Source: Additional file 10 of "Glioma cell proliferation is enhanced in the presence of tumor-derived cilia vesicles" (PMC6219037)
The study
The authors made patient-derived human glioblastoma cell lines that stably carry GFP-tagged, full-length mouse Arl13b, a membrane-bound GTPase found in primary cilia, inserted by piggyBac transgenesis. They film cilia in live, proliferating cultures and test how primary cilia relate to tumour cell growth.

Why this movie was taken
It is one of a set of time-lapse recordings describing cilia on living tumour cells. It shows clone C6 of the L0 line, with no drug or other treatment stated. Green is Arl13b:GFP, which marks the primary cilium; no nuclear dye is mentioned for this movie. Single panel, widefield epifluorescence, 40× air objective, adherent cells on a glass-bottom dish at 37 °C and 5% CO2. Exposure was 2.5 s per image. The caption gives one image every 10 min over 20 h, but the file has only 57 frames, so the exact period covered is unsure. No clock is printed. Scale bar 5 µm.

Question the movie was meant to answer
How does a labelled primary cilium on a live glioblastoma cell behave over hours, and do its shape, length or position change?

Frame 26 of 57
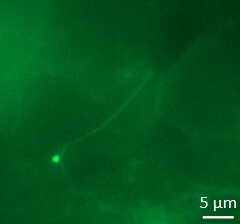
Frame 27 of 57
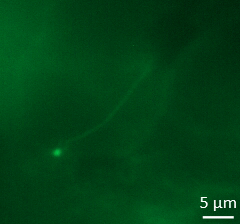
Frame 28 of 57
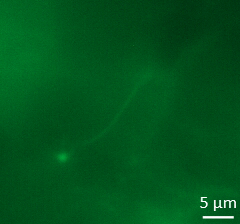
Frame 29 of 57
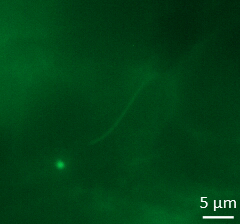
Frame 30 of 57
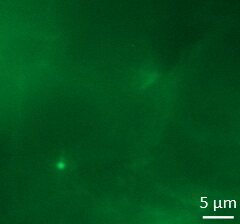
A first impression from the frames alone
The intense tip knob parts from a still-extended shaft, leaving a wide gap. Seen: the distal link fades by frame 28. At frame 29 shaft and knob are both sharper, yet several µm between them carry no traceable signal. In frame 30 the knob stays put while the shaft vanishes. Known: other ciliated cells release tip membrane by actin-dependent scission. Inference: this looks like tip release from an unusually long, thin process, leaving a large membrane body behind. Rupture of a strained neck is an alternative to regulated scission, since the two ends diverge slightly between frames 28 and 29.

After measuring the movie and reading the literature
A long tumour-cell cilium sheds its tip
A very long cilium on a brain-tumour cell loses its bright tip, leaving a gap of a few micrometres, and the rest of the cilium is gone from view by the next image; the paper's authors already describe this.

What cannot be tested comes first. This is one cilium, filmed in one plane and one colour at a nominal 10-minute interval. Whether the tip was cut or torn, whether actin took part, and whether a very thin thread remained are all open.

What is seen is clear. The cilium becomes a thin process of nearly 20 µm carrying a bright Arl13b:GFP knob. In frames 24-27 the stretch beside the knob carries 74-95% of the mid-shaft signal. In frame 29 it carries about a tenth and is within background, while the shaft stays bright. The dark stretch is about 3 µm. Frame 28 is blurred and its link is still above background, so the reader's fading at 28 is largely focus. The knob is equally sharp in frames 27 and 29, so focus alone does not explain the loss. The break falls between frames 28 and 29.

By frame 30 the shaft is gone while the knob has hardly moved. The base patch brightens, which suits retraction, but a fold out of focus would look alike. One measurement goes against a clean break: weak signal near the knob in frames 30-31, which may be halo, a nub or residual membrane.

Two of three other movies show a knob parting from its shaft. In file 6 the distance jumps from about 1.2 to about 7 µm in one frame and the shaft shortens by about 5 µm. In file 9 the gap opens gradually. File 13 shows fragments, without a clean parting. The abrupt shortening here and in file 6 would suit a neck under strain; file 9 does not. In neither other parting did the whole shaft vanish by the next frame. The movies were chosen to show shedding, so these counts are not rates.

The finding is already in the paper. The caption of this file says the cilium appears to excise its tip and then rapidly retracts, and the Results repeat it. Figure 3 shows similar events in two clones, Figure 4 reports how often they occur, and fixed cells show similar swollen tips. F-actin is shown only in some fixed cilia. Vesicle fission from cilium tips is described in NIH3T3 cells, and rapid cilium shedding in IMCD3 cells.

Only the break timing, gap size and focus control are added.

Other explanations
1. Rupture of a strained neck rather than regulated scission (a sub-case of release; undecided, about 40% within it). For: the knob moves about 1.3 µm between f28 and f29 (part drift); about 4 µm of visible length is lost at the break; file 6 likewise loses about 5 µm of shaft in its separation frame; a faint line beside the knob in f26 could be a contact. Against: file 9 opens gradually over about 9 frames with little initial shortening. No tension measured.
2. Continuous thin or out-of-focus thread, no full separation at f29 (about 12%). For: single plane, f28 blurred, weak near-knob signal at f30-31. Against: equal knob width at f27 and f29, sharp shaft end at f29, independent later behaviour.
3. Shaft folded or left focus at f30 rather than retracting (about 20% for that step). For: cilia in these clones re-extend. Against: not seen again f31-35, base patch brighter.
4. Retraction fibre or nanotube rather than cilium (about 5%). For: about 20 µm, thin, no axoneme marker. Against: Arl13b enrichment; nearly all aaTub+ cilia of these clones are GFP+ (Fig. 2b); enlarged tips on aaTub+ cilia (Additional file 1).

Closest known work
Nearest: PMC6219037 (source, opened). Same event in the same movie. Left as new: only the frame timing, gap size and focus control.
PMC8789910 (opened at passages): induced PIP2 synthesis in NIH3T3 gives swelling and a vesicle leaving the distal tip, shortened cilium left, actin-dependent. Differs: induced, other cell and marker.
PMC6699714 (opened at passages): rapid whole-cilium shedding in IMCD3, with distal detachment in some cases. Differs: mainly the whole cilium is shed.
PMC11724091 and PMC9438925 (search abstracts only): actin-dependent ciliary ectocytosis, and a review of ciliary vesicles.

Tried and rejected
Defocus as the sole cause of the gap: equal knob width at f27 and f29. Repeated frames: none. Drift: too small. A check null at f26: contaminated, redone in a check. My earlier statement that the file 9 shaft stays extended: corrected, it shortens from 11.5 to 8.6 µm over f68-85. First gap detector on file 6 failed at f16-21 and f23 and gave a false 3.9 µm gap at f12; the repeat at a lower threshold gave 1.17 µm at f12. Base-patch rise as signal conservation: not used quantitatively. Nub on the knob at f30-31: visible, angular profile small and inconsistent, origin not claimed. Knob identity after about f40: too weak.

